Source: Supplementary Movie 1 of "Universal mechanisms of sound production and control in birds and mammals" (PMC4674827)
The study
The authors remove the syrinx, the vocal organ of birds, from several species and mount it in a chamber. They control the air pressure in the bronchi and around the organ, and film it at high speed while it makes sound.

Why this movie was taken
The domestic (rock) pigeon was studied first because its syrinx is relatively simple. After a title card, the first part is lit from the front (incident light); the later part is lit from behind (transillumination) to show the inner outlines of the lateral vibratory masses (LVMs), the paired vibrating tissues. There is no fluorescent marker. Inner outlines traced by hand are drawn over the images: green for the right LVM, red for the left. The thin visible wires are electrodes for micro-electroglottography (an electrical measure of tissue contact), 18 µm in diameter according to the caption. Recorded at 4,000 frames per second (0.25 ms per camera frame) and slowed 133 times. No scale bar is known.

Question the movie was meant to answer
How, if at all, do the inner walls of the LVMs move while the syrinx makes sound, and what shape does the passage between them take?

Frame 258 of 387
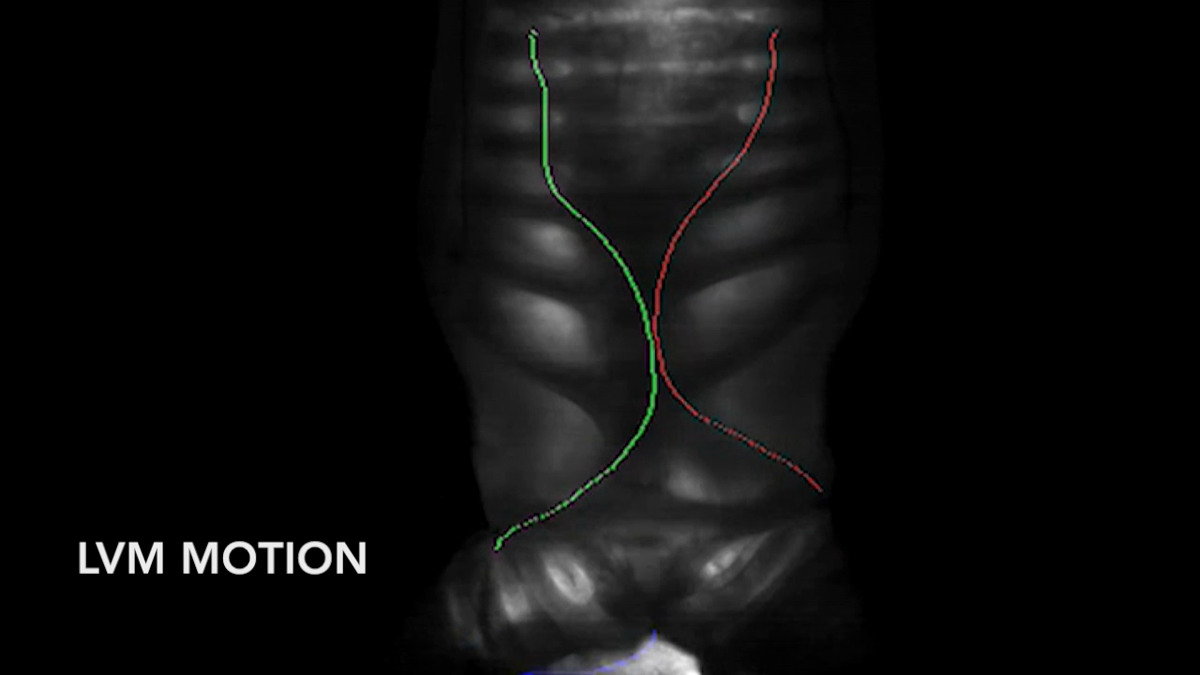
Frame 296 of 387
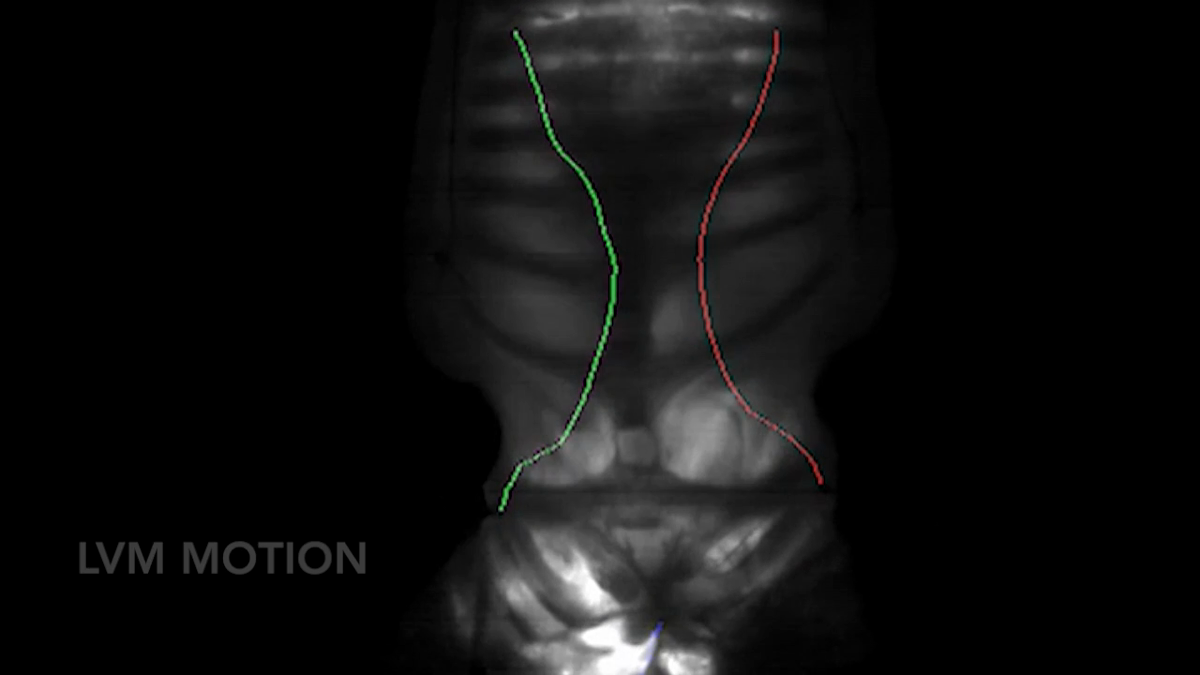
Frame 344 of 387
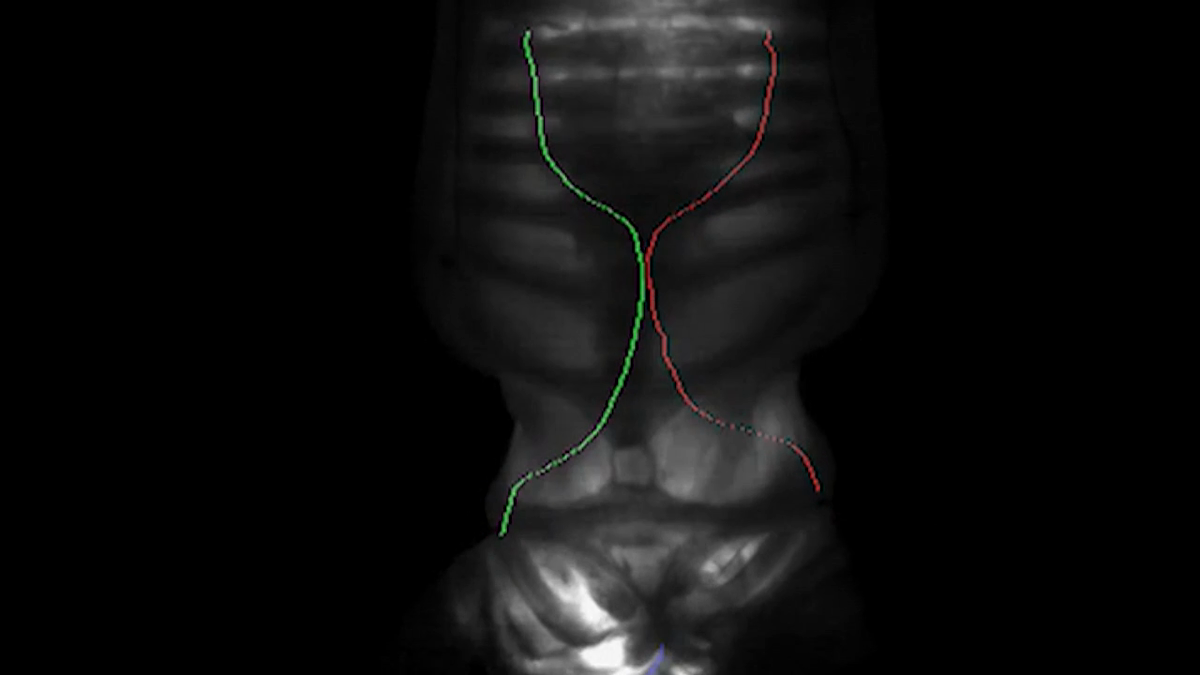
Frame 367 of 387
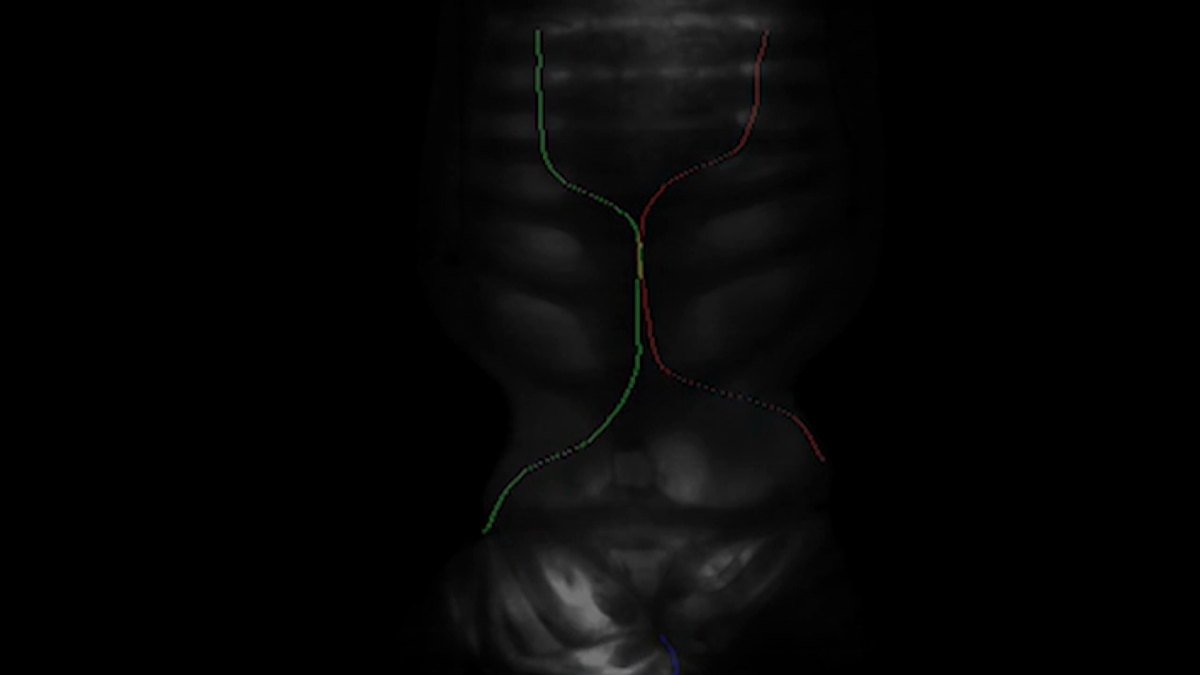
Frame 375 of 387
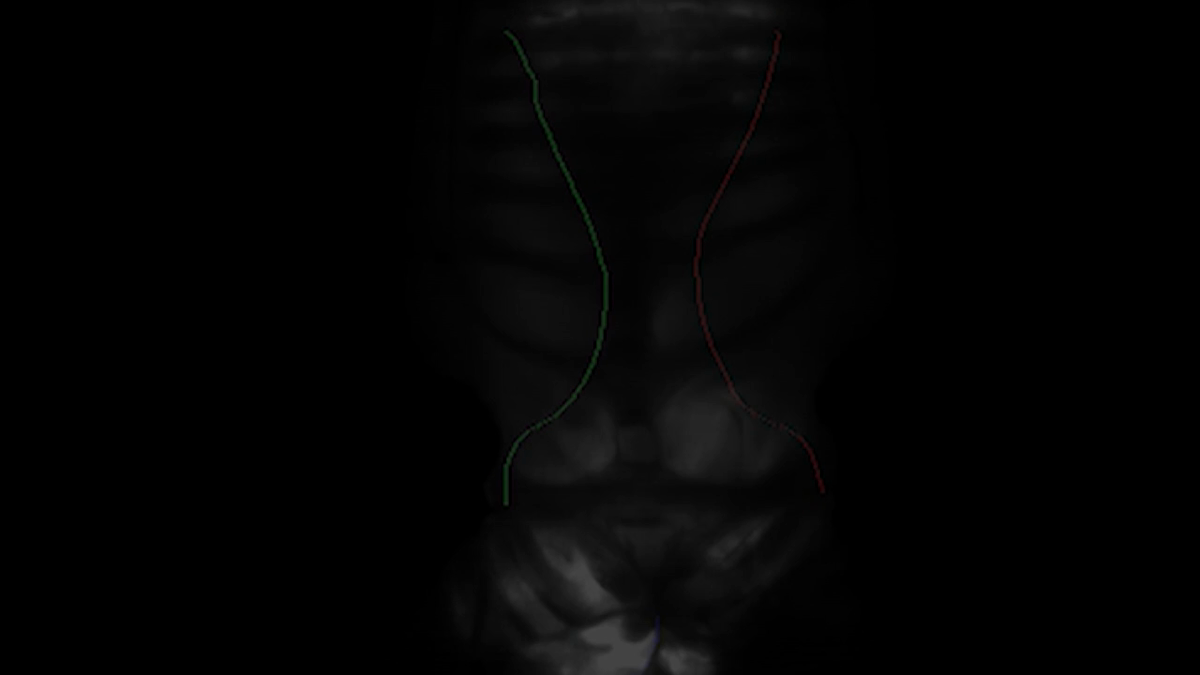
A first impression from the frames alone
Pigeon LVM inner walls carry a bronchus-to-trachea wave with alternating passage shape and a migrating contact zone. Seen: the traced walls are widest at frames 275 and 352. They narrow with a bronchially placed constriction (253, 308, 330), then touch or nearly touch below or at the fork (258, 363). The contact then lies closer to the trachea while the bronchial side flares open (286, 341, 344, 367), and the walls part with a passage converging toward the trachea (264, 296, 319, 374). Known: in mammalian vocal folds, a passage that converges while opening and diverges while closing lets airflow feed energy into the tissue. Inference: this isolated bird organ probably sustains itself the same way, despite its separate evolutionary origin, and a purely aerodynamic whistle is unlikely. Sealing and energy transfer are not measured.

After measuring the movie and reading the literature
Pigeon voice-organ walls ripple like vocal folds
In one isolated pigeon voice organ, the two vibrating walls close and reopen first near the lungs and then nearer the windpipe, so the passage has a different shape when closing than when opening; this is real, and it is the main result of the paper that published the movie.

What cannot be tested comes first: the movie holds no pressure, flow or work record, so whether the wall motion draws energy from the air is inferred, not seen.

The pigeon syrinx holds two facing soft masses. Do their inner walls move as one block or as a travelling ripple? I extracted the hand-drawn contours over frames 248-362, about 4.3 cycles of one preparation. The oscillation repeats every 26.4 file frames, about 152 Hz. With duplicates removed, the bronchial level (y=380) closes before the tracheal level (y=260) in 4 of 4 closings, and y=420 opens before y=260 in 4 of 4 openings. The passage is divergent in 37 of 40 closing frames and convergent in 38 of 40 opening frames; the five exceptions fall at the start of a stroke. The traced walls meet in 4 of 4 full closures, and the narrowest point travels from y about 380 to 265. The observation is confirmed, with one correction: the near-contact at frame 258 lies behind the fork arms.

Some measurements went against a tidy wave. On closing, y=420 does not lead y=380, and on opening y=240 precedes y=260 in 3 of 4 cycles. The outer outline is not ordered and partly runs the opposite way. Off-midline brightness is irregular. Midline brightness in the unannotated segment, free of tracing, does run broadly from bronchus to trachea, with departures at two levels. Rings shift axially by 23-29 px, but subtracting this leaves the constriction's travel unchanged.

Tinamou and zebra finch show the same direction; the dove is weak support, and ostrich and cockatiel were not measured. The dove is nearly still in the segment labelled below threshold.

The best explanation is a tissue wave running with the airflow during self-sustained oscillation, as in mammalian vocal folds. A modelled human larynx shows the same alternation, credited with net energy transfer. Air-column inertia could still contribute. A pure whistle is very unlikely, since the walls meet each cycle and sound excitation coincides with opening and closing.

This is the source paper's headline. Its text describes divergent closing, rectangular collision and convergent opening, citing this movie, and draws the same conclusion of convergence with mammals. Figure 1 plots the shapes, delays, wave and glottovibrogram; Figure 4 the speed; Figures 2 and 3 other birds. Real, already reported, nothing new left.

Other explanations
1. Hand-tracing bias or interpolation behind opaque cartilage. For: contours were traced manually; drawn lines cross by up to 7 px; off-midline raw brightness is irregular. Against: midline raw brightness has the same broad order; the paper's uEGG delay is electrical. About 2% as the whole explanation.
2. Whole-organ or cartilage motion carrying the narrow point. For: rings shift axially about 23-29 px peak to peak. Against: constriction travel is 265-380 px raw and 265-382 px corrected. About 1%.
3. All levels in phase, with energy from air-column inertia. Against: 77 deg lag between y=420 and y=240 and 4 of 4 delays. Inertance could still contribute; untested.
4. Pure aerodynamic whistle. Against: walls meet in 4 of 4 full closures; sound aligns with opening/closing in the paper. Under 2%.
5. Playback artefact. For: near-duplicate frames. Against: result holds with them removed, and duplicates cannot delay one level relative to another. About 1%.

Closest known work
PMC4674827 (source paper, opened): same movie, same observation, same interpretation, plus uEGG, sound timing, wave speed and further species. Nothing is left as new.
PMC5304452 (opened, passages): computer model of a human larynx; glottis convergent on opening and divergent on closing, said to ensure net energy transfer. Same shape pattern; differs in organ and in being simulated.
PMC7979720 (opened, passages): states that birds sound by self-sustained labial vibration following MEAD; zebra finch, no wall-wave shape in the passages read.
PMC6366696 (opened by keyword, no match): acoustic theory of syrinx position; not wall kinematics as far as the abstract shows.

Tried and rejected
- Outer outline as an independent proxy: came out against. Phase is non-monotonic, varies with brightness threshold, and in part runs opposite to the inner wave; it mixes axial shift and shoulder shape, so it is not a usable test.
- Off-midline brightness windows: irregular order, r2 0.11-0.96; rings move through them.
- Midline brightness: departures at y=360 (37 deg) and 390 (96 deg), and a poor fit at y=240 (r2 0.22).
- Strict level-by-level order: fails at the ends (y=420 vs 380 on closing; y=240 vs 260 on opening).
- Dove brightness fits weak, r2 0.06-0.51. Zebra finch contour missing in part of the cycle. Tinamou out of order cranially.
- Cartilage-shift correction left the constriction travel unchanged.
- My first shape percentages included duplicate frames; replaced by unique-frame counts.

